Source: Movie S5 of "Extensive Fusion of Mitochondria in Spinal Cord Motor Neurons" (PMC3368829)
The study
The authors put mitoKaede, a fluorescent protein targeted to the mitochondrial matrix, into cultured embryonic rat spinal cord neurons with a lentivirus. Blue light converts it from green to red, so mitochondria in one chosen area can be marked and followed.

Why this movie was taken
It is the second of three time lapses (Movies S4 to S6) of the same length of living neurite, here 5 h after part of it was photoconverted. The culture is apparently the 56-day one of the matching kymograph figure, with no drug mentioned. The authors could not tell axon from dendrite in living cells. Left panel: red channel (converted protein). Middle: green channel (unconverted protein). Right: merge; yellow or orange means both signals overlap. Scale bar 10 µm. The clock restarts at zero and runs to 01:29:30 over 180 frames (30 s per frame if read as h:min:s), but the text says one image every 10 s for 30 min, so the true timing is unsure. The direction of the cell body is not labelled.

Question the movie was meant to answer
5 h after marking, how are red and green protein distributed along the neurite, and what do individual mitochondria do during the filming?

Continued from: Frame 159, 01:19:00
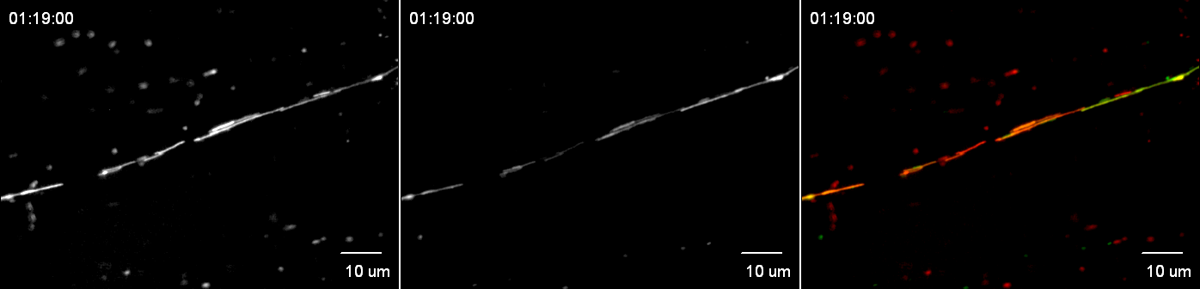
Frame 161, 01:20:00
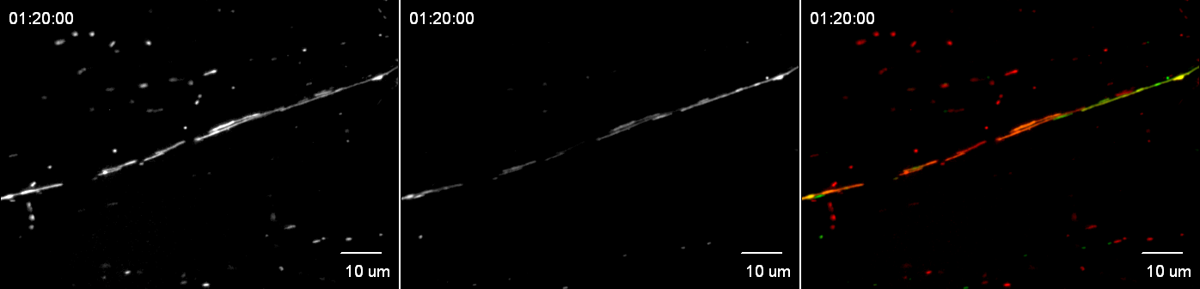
Two unconverted mitochondria are being hauled inward along the thick thread, and the follower probably catches the leader. The follower covers about 6 µm of the packed strands by 1:19:30 (0.2 µm/s by the clock), while the leader advances 3–4 µm to the thread's far tip and then stops. By 1:20:00 the strand behind shows only weak, even unconverted signal and the tip body is brighter, so the follower probably ran another 7 µm or so to join it. The follower leaves no lasting bright patch, which fits another pass without detectable mixing. Stacking or fusion at the tip would look alike.

The loose converted strand at the junction slides another 2–3 µm outward, onto the first threads, against this inward traffic. The small double-labelled creeper emerges from the first threads about 2 µm into the larger gap. Converted matrix is therefore being carried outward while unconverted matrix comes in.

Unconverted bodies also appear at both ends, one beside the far long thread's bright end and one just inside the bright mixed mitochondrion, which advances about 4 µm. The long threads stay anchored.

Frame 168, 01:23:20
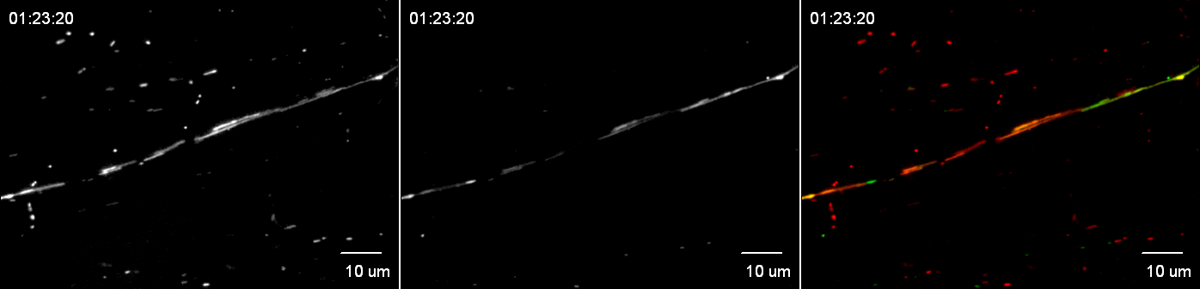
An unconverted mitochondrion, the suspected arrival at the far long thread's bright end, is hauled inward along that thread, reversing once before it reaches the larger gap. It advances about 4–5 µm by 1:20:30 (0.15 µm/s by the clock), slows by 1:21:00, and at 1:22:00 an unconverted body lies some 3 µm back. It then runs about 8 µm by 1:23:00 and brakes at the gap-side tip. Opposing motors probably contended before one prevailed, although a second mitochondrion replacing the first would look similar.

The body stays compact and mostly unconverted, and the thread behind it returns to weak signal. It therefore slid past without visible matrix mixing, as the bright double-labelled end it left also did not change.

From the other side, the loose converted strand keeps creeping outward along the first threads, about 4–5 µm by 1:23:20, which brings it close to the larger gap. It keeps its strong converted signal as it slides over them, so overlap again does not mean mixing.

At the thick thread's far tip, unconverted signal fades and strengthens on the next thread, so the pair stacked there probably moved on inward. The other long threads and the bright mixed mitochondrion stay anchored.

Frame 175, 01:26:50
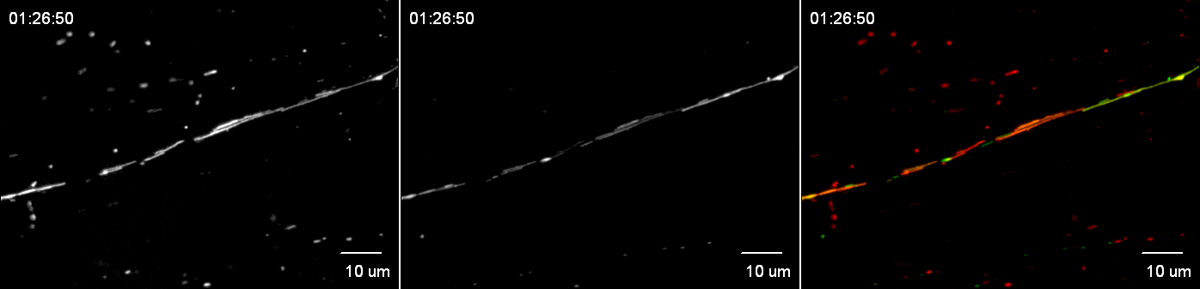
A marked mitochondrion leaves its own stretch and crosses the larger gap, while an unconverted one passes it going the other way. The loose converted strand reaches the gap-side end of the first threads at 1:24:00, slides out of them by 1:25:00 and lies alone in the gap, about 3–4 µm long, at 1:25:30. It then jumps some 4 µm onto the far long thread's tip by 1:26:00 (0.15 µm/s by the clock) and slips along it, becoming hard to separate. This is direct transport of converted protein, some 20 µm since it came loose.

The unconverted mitochondrion from the far long thread crosses it at 1:24:00–1:24:30, reaches the junction at 1:25:00, a steady 0.15–0.2 µm/s, and the middle of the second thread by 1:26:00. It then backs up about 1 µm and another 4 µm by 1:26:50, as if the opposite motor type had taken over. Both keep their own matrix.

A fainter unconverted body follows along the far long thread, is in the gap at 1:26:30 beside the nearly still double-labelled creeper, and nears the first threads by 1:26:50. Another now lies beside the thick thread's near tip, perhaps outbound. The other long threads and the bright mixed mitochondrion stay anchored.

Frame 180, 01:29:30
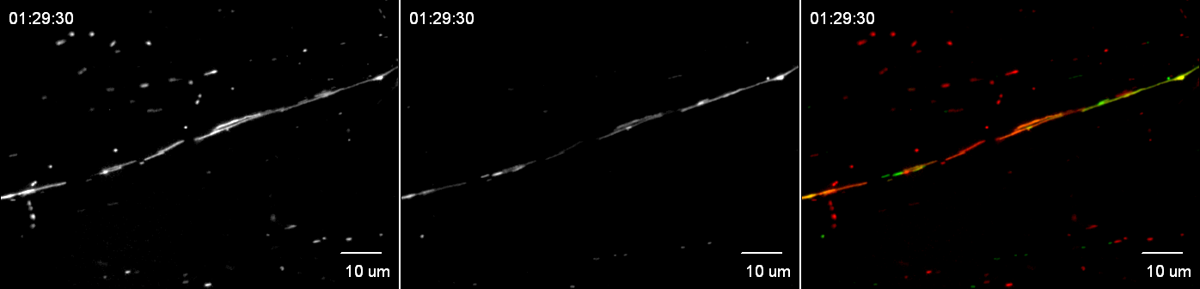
Two unconverted mitochondria are hauled outward along the converted threads while others go inward, so both motor polarities are active to the last frame. The reversed body backs nearly 5 µm onto the first converted threads by 1:27:30, pauses, runs another 5 µm by 1:28:30 (0.16 µm/s by the clock), pauses again and noses into the larger gap. The body from the thick thread's near tip, now confirmed as outbound, follows onto the first threads.

The inbound body probably crosses the first threads and reaches the second thread's far end by 1:29:00, passing the follower. The double-labelled creeper in the gap does not move. A new arrival creeps inward and stalls beside it, within about 3 µm of the oncoming body, perhaps from crowding. The converted mitochondrion that crossed the gap creeps another 2 µm or so along the far long thread by 1:28:30, then merges with its signal.

The travellers stay distinct and most long threads stay anchored. Filming thus shows unconverted and, less often, converted mitochondria changing places, with one clear fusion, at about 18:00. Repeated over 5 h, transport with occasional fusion could explain the graded overlap.

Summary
Mitochondria in this neurite behave as two populations. Most long threads, probably anchored, hold position. Small, mostly unconverted mitochondria travel past them in runs, pauses and reversals. Opposing traffic from about 8:00 implies motors of both polarities, although kinesin and dynein cannot be assigned. One body, probably the same throughout, was carried about 35 µm into the converted middle by 46:00, then out to the far long thread by 57:30. Later bodies passed one another on the second thread (1:07:00–1:08:30) and crossed in a train (1:10:00–1:14:00). Runs were typically 0.1–0.2 µm/s by the clock, or about three times faster if images were 10 s apart. Anchoring was not absolute: the far long thread slid about 2–3 µm, and a converted strand came loose at about 1:16:00, crossed the larger gap by 1:26:00 and slipped along the far long thread. Most encounters left no trace, but one docked body mixed its matrix with a converted thread between 17:30 and 18:00, the clearest fusion here. No fission was seen.

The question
The movie answers this largely. At 00:00:00, converted protein spans the visible neurite and dominates its middle; unconverted protein is weakest there and stronger toward both ends. Both overlap in many mitochondria, especially the bright one at one end. This pattern is broadly kept to 1:29:30, although unconverted signal rises by roughly a third near the bright mixed mitochondrion without a matching rise in converted signal. Individually, large mitochondria mostly stay, small ones move both ways, and at least one docked traveller fused. The companion film made just after conversion (S4) shows much of the part it shares with this one with almost no visible unconverted protein, and the film at 21 h (S6) shows both forms along most of the neurite. Display settings may differ, but this makes later gain of unconverted protein likelier than incomplete conversion there. How much came from fusion and how much from new import is not shown.

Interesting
First, most long-distance travellers are unconverted, perhaps a mobile pool entering from elsewhere, but converted ones travel too: thin rods in the gap (16:30, 56:00, 1:12:00) and the strand that crossed it (1:24:00–1:26:00). Others could hide against converted threads, so their share is underestimated. Marking a flanking region, then tracking both channels, would test this.

Second, passing rarely mixed matrix, whereas fusion at 18:00 followed at least 12 min of docking. A second body docked at the same threads from about 37:00 for over half an hour without visible spreading, so docking is not sufficient. Confidence is high that most passes gave no large exchange, moderate to high for the one fusion, and low about what permits it. In fly larval axons, both stationary and moving mitochondria fuse and divide regularly (PMC4705540). Photoactivating one mitochondrion's matrix, with mitofusin or OPA1 depletion, could detect small transfers.

Third, travellers often brake or reverse near packed threads (38:50–42:00, 1:10:00–1:12:00, 1:26:00–1:29:30). Crowding, temporary docking or motor contention could each do this. Reconstituted TRAK adaptors can avoid a tug-of-war by excluding kinesin from dynein-driven complexes (PMC10011603), so reversals may be motor switching. The pauses are clear; their cause is uncertain. EB3 imaging to map microtubule polarity, syntaphilin depletion if this is an axon, and correlative electron microscopy could help separate these.

